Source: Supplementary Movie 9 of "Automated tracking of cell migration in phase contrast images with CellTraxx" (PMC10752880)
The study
The authors present CellTraxx, free software that segments unlabelled cells in phase contrast time-lapse images from the darker grey of their nuclear region, links them from image to image and calculates migration measures. They test it on several cell lines and assays.

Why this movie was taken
It is one of a set testing the software on cell lines of different morphology. Untreated U2OS cells (human osteosarcoma, epithelial morphology, low contrast) were seeded sparsely in a 96-well ImageLock plate for random migration and imaged with the 10X objective of an Incucyte S3. There is no fluorescent label. Single panel: grey is the phase contrast image; each coloured dot is the software's centre for a cell in a valid track, and the line behind it is its path so far. Colours only tell tracks apart. Cells without a long enough track carry no dot. The thin rectangle probably marks the analysis region. One image every 10 min for 10 h (61 frames), no printed clock. Scale bar 100 µm.

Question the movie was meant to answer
Can the software recognise and follow these cells, and how do they move over the recording?

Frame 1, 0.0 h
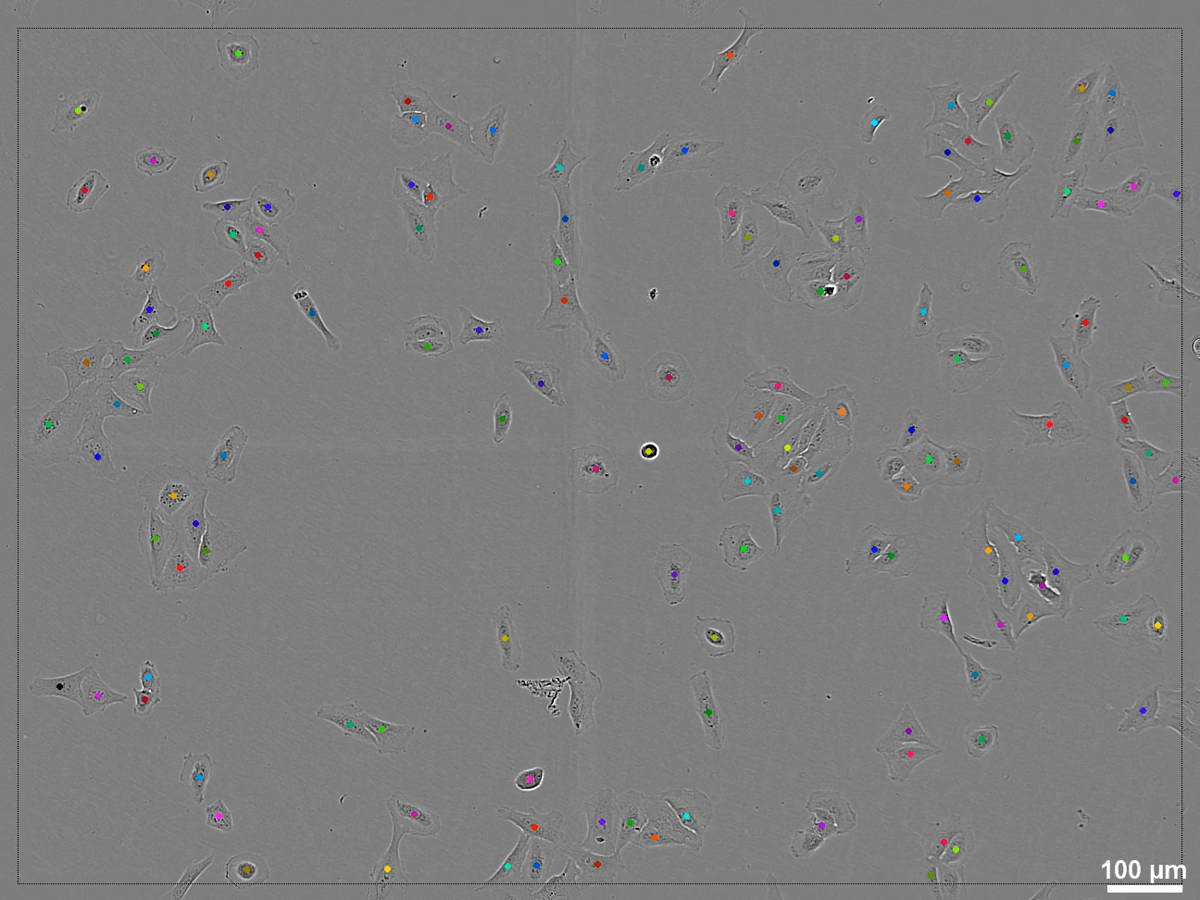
These are U2OS osteosarcoma cells, adherent and well spread on plastic, crawling without any imposed gradient or wound. Each cell normally moves by polymerising actin at a thin lamellipodium, gripping the substrate through integrin adhesions, and pulling its rear forward with myosin II. Which edge wins this competition sets the direction, so an isolated cell should wander, while a cell touching others is probably held back or redirected by its contacts. The experiment asks how far and how persistently each cell moves over 10 h, and whether its nuclear region is distinct enough to follow without a label.

At the start the cells are sparse and mostly flattened, with dark, granular nuclear regions inside broad, faint skirts of cytoplasm. Some are spindle-shaped or drawn out into tails, which suggests polarity; others are rounder with margins spread on all sides. Many sit in small islands or close pairs, some perhaps sisters from recent divisions, leaving large areas of open substrate. One bright, rounded cell near the centre has little adhesion and could be in mitosis or dying. Most cells carry a centre, but some do not, and one pair of adjacent nuclei shares a single dot, so tight contacts may blur cell identity. No paths exist yet, so motility cannot be judged.

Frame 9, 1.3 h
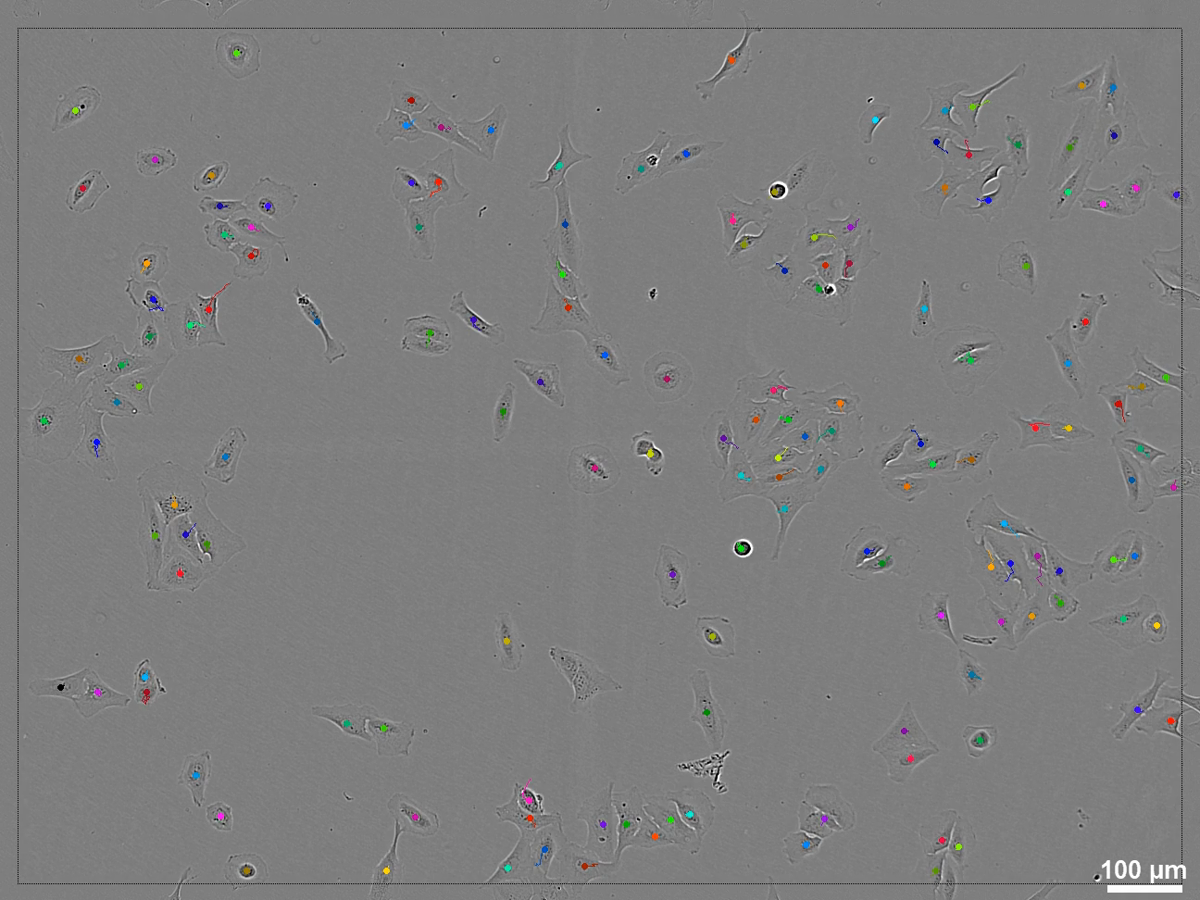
The population is proliferating as well as crawling. The bright round cell near the centre stays round until about 0.7 h, is cleaving at 0.8 h and is now two joined lobes, so it was mitotic rather than dying. Below it, a partly rounded cell becomes spherical by 0.2 h, splits by 0.8 h and its daughters are already flattening. Two more spread cells have since rounded up, probably entering mitosis: adhesions are disassembled and cortical myosin tension rises, which suspends crawling.

Most other cells have moved less than a body length, though lamellipodia and tails are being remodelled, so movement so far is mainly local. One cell in the left-hand group has travelled about 40 µm, losing its stretched shape as it left the neighbouring island, perhaps as its tail released.

Some paths are not migration: where two close nuclei shared a centre, it jumped sideways onto one once both were resolved.

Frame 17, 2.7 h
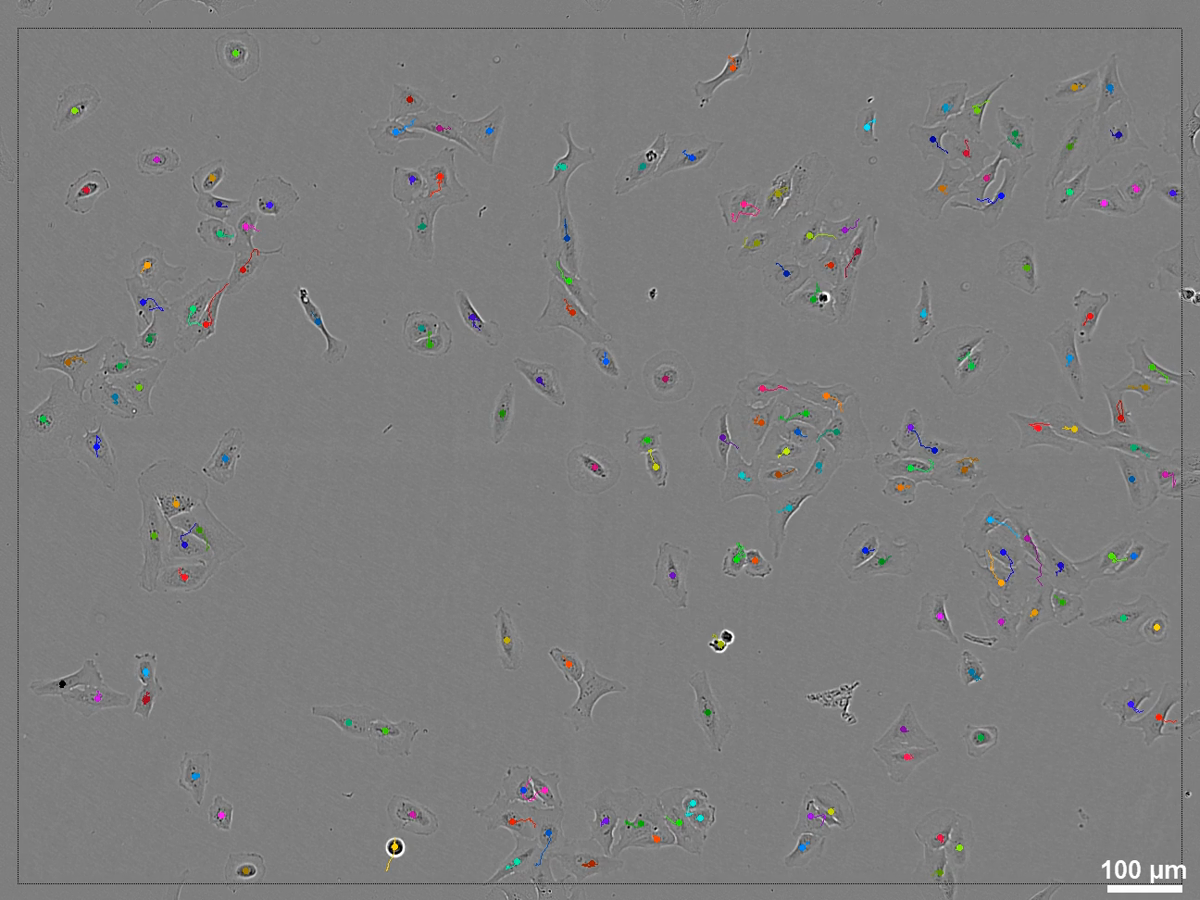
Contact with neighbours seems to be stirring these cells more than holding them back, which weakens my first expectation. Isolated, evenly spread cells have hardly left their starting points: a cell with no neighbour within about 70 µm has typically ended 5 µm from its start, against about 17 µm for cells within 45 µm of another. Protrusion all round probably gives an isolated cell no dominant front. The longer paths lie in the groups, especially the right-hand island, where cells slide past one another. Contact may suppress protrusion on one side and so polarise a cell, although identity swaps in crowded spots could lengthen some paths.

Division continues. Both rounded cells noted earlier prove to be mitotic: each is two-lobed at 1.7 h and its daughters then flatten, the lower pair already with a centre each. Near the bottom, another cell rounds by 1.8 h and has split by 2.2 h, and one below the centre has just cleaved. A spindle-shaped cell rounded by 1.5 h and remains round; its path is largely its body recoiling toward its tail, not crawling.

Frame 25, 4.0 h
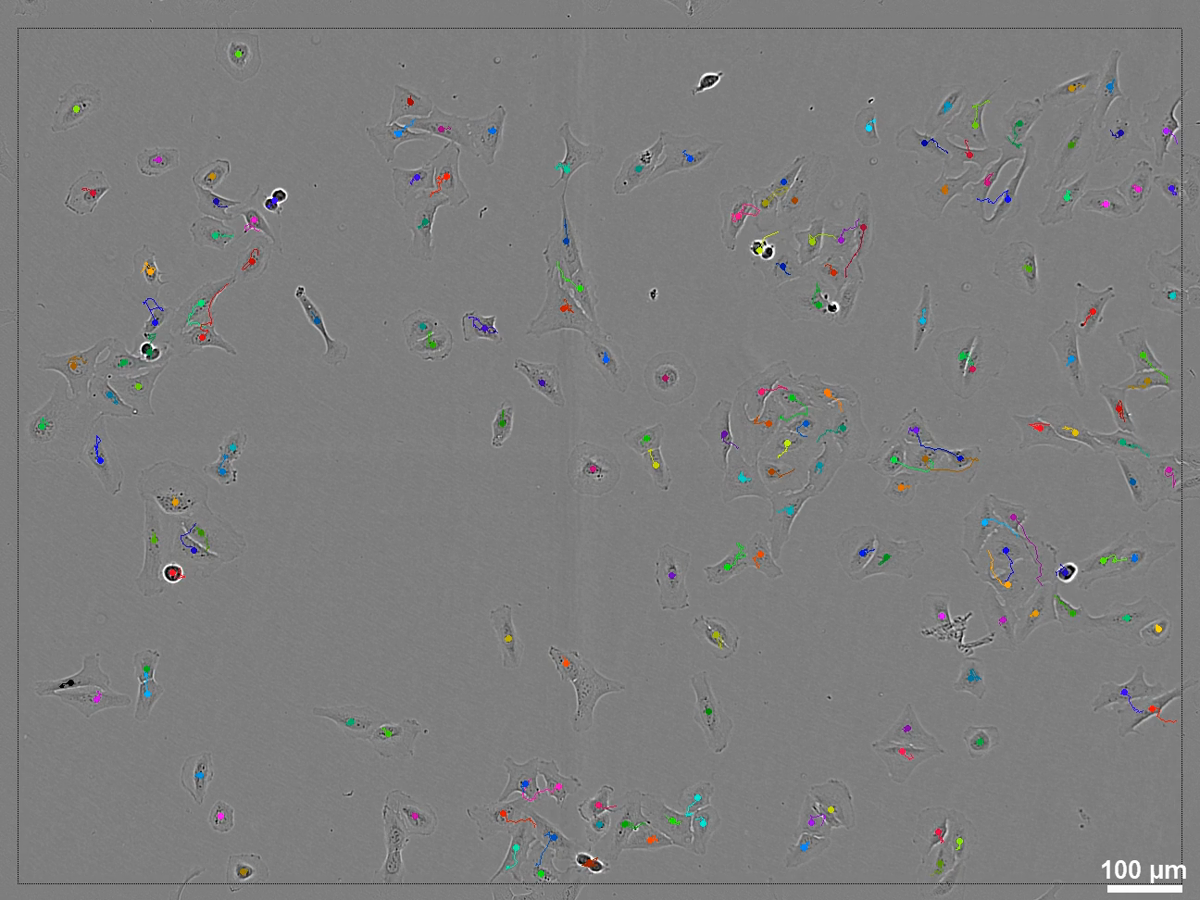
Division now dominates the changes, with at least eight cells cleaving in 1.3 h, scattered through groups and open areas alike, as expected of an unsynchronised, cycling population. Time spent round varies. An isolated cell near the left-hand groups is narrowing but still attached at 2.8 h, round at 3.0 h and cleaving at 3.3 h, whereas the spindle-shaped cell noted earlier was round for about 1.3 h before splitting at 2.8 h, perhaps because its chromosomes took longer to satisfy the spindle checkpoint. Both pairs of daughters are flattening, as integrin adhesions presumably re-form. Two cells remain round, and the elongated cell near the top has just contracted, probably entering mitosis too; its centre is lost with its shape.

Migration remains patchy. Right of the large central island, neighbours slide in opposite directions, supporting contact-associated movement, though track swaps there are possible. One isolated spindle cell has become broad and irregular with a short, looping path, so its earlier polarity did not last.

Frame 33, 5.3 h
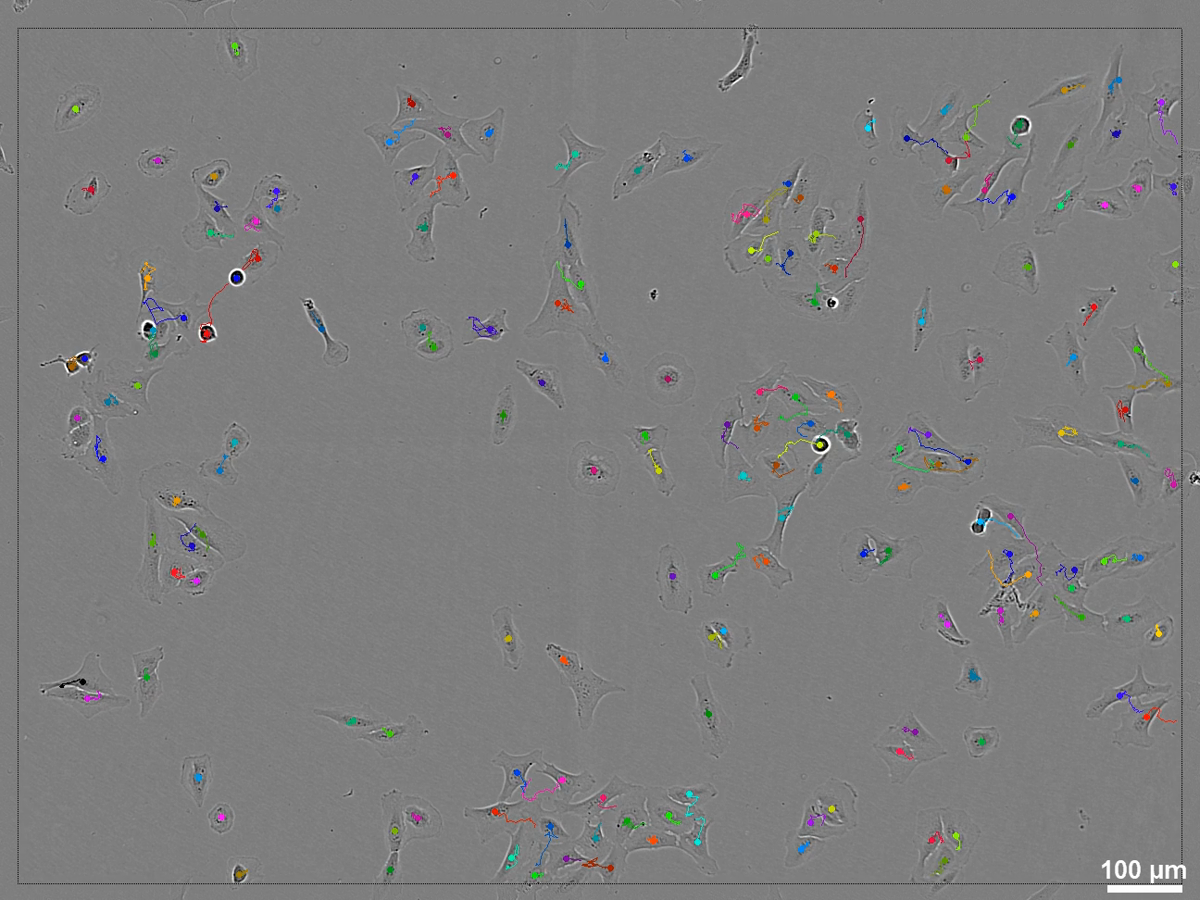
Mitosis remains the main driver of shape change, and crawling stays secondary. At least eight cells cleave, and four more are round at 5.3 h, presumably in mitosis. The contracted cell near the top was indeed entering mitosis: it is spherical at 4.2 h, two-lobed by 4.7 h, and its daughters then spread into an elongated pair. Several cells run to a similar schedule. One in the right-hand island is contracting at 4.5 h, round at 4.7 h and cleaved by 5.2 h, which makes the spindle-shaped cell's 1.3 h look unusually slow.

Neighbours do not prevent rounding: a cell at the central island's margin divides as another inside it rounds up. At the far left, a dividing cell keeps a thin process, probably a retraction fibre; in other cells these keep mitotic cells anchored and guide re-spreading.

Isolated interphase cells have still barely moved. Rounding pulls each nucleus toward the remaining attachments, so some path segments are recoil rather than migration.

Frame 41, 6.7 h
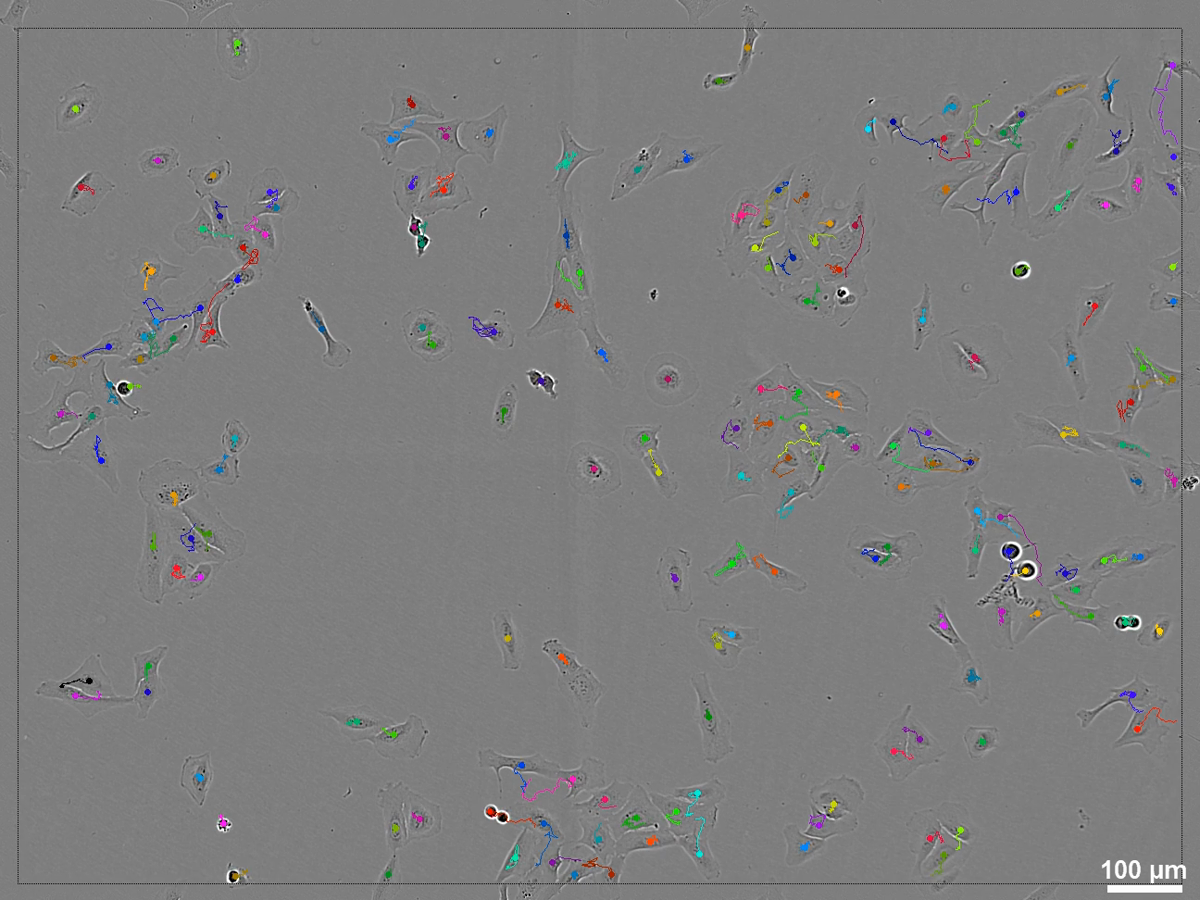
The four cells that were round at 5.3 h have now all cleaved, which confirms they were in mitosis. New entries keep pace: four others round up and divide within this interval, and four more are round at its end. An isolated spindle-shaped cell near the centre is contracting at 5.8 h, round at 6.0 h and cleaving at 6.5 h, close to the usual schedule. Two touching cells in the lower right-hand group round up together by 6.2 h, perhaps sisters still in step from their last division. Re-spreading is quick: the central island's daughters, still round at 6.2 h, are flat by 6.5 h, presumably as adhesions and protrusions re-form.

The sisters near the top have drawn apart, so division itself disperses cells. Near the lower left, a cell shrinks into a small, ragged body; this could be early mitosis or death.

Isolated interphase cells still hardly move, whereas one at the right-hand edge has travelled roughly 50 µm.

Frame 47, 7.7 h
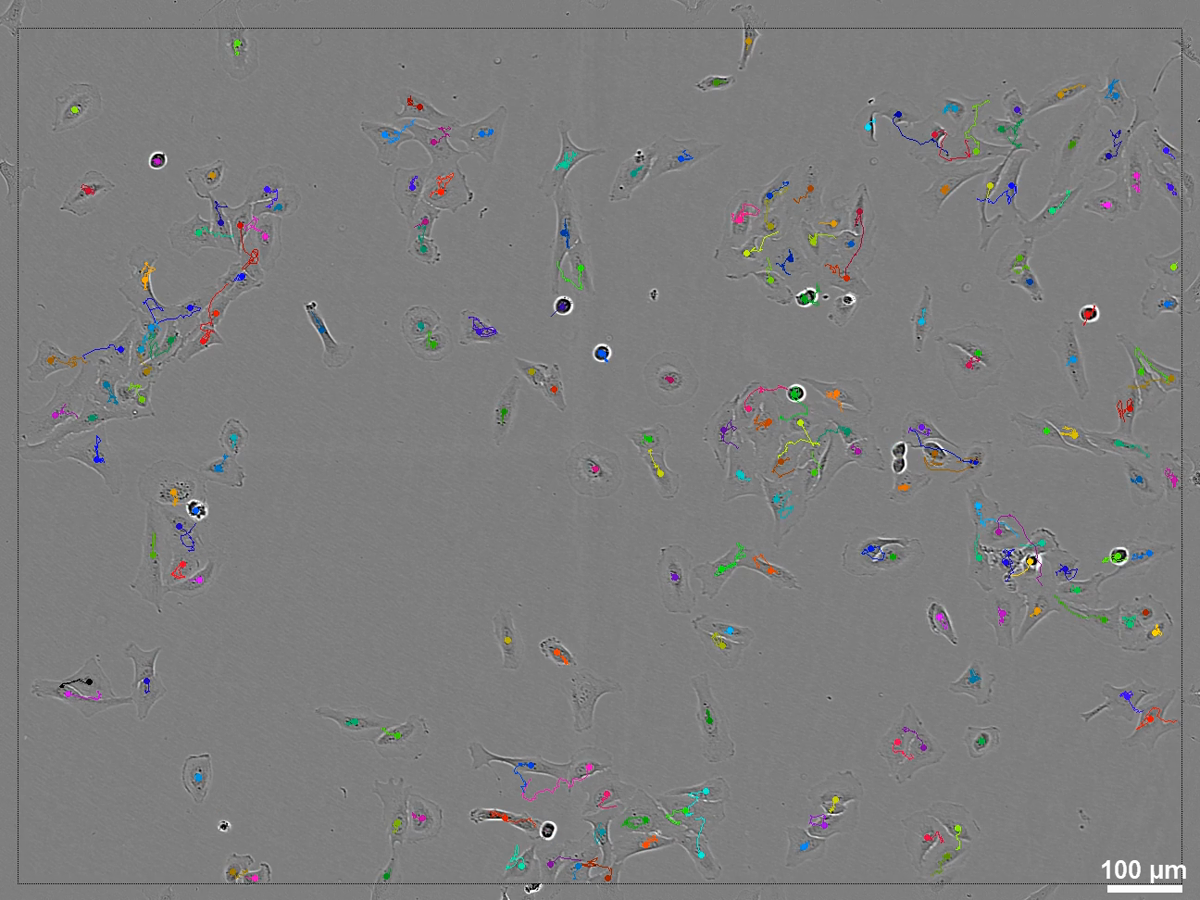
Entry into mitosis has outpaced exit: about eight cells are round at 7.7 h, against four at 6.7 h. This may be a chance cluster in an unsynchronised population. Two neighbours in the central chain round up within about 20 min of each other, breaking the chain as they retract. An isolated spindle-shaped cell on the right contracts at 6.8 h, is spherical by 7.0 h and has not yet divided. A cell beside the central island goes faster, flat at 7.0 h, round at 7.2 h and cleaved by 7.5 h.

The two touching cells were not tightly in step: one cleaves at 6.8 h, while the other is still round at 7.2 h and its outcome is hidden by crowding. Earlier daughters, including the pair in open space on the right, flatten within about half an hour.

The ragged cell near the lower left has neither divided nor re-spread and has lost its centre, so death is now likelier. The long-travelling cell's track ends at the right edge; elsewhere crawling stays short.

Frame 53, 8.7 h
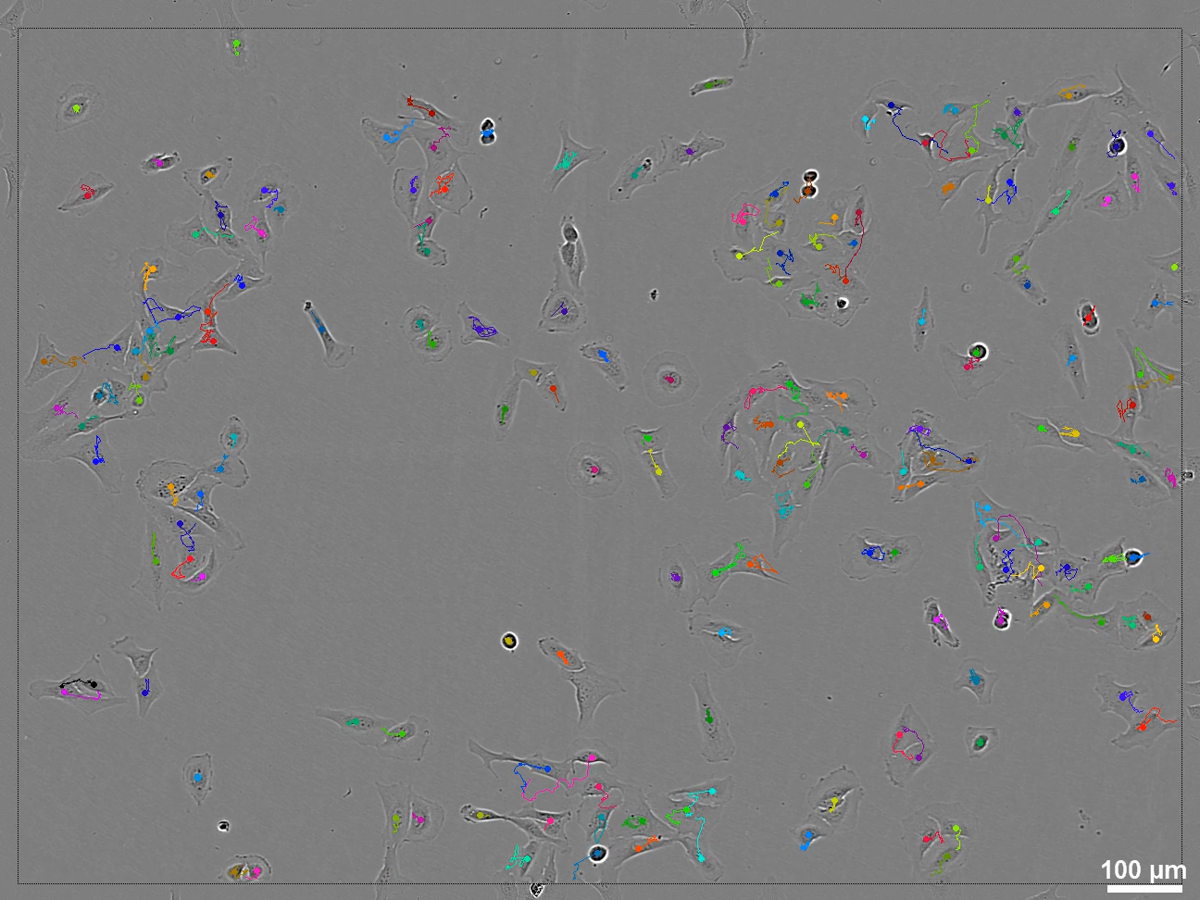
Division has caught up: the cells rounded at 7.7 h have nearly all cleaved, so their cluster was transient and gives no sign of a mitotic block. About fifteen cells cleave in this hour, the busiest so far, because several others enter and finish within it, and about six are round and uncleaved at 8.7 h.

Mitotic timing varies widely. The spindle-shaped cell on the right, round since 7.0 h, cleaves only at 8.3 h, so the earlier 1.3 h example was slow but not unique. By contrast, an isolated cell above the central islands is flat at 7.7 h, round at 7.8 h, cleaving at 8.2 h and already spreading at 8.3 h. The difference probably lies in how quickly chromosomes attach and satisfy the checkpoint. Daughters of another isolated cell flatten within 10 to 20 min of cleaving, perhaps re-spreading along retained attachments.

A small bright body beneath the upper island has been there since the start without ever dividing, so it is probably a dead cell or remnant. In the left-hand group a granular cell has begun to contract; this could be early mitosis or death. Interphase cells elsewhere extend their paths only slightly.

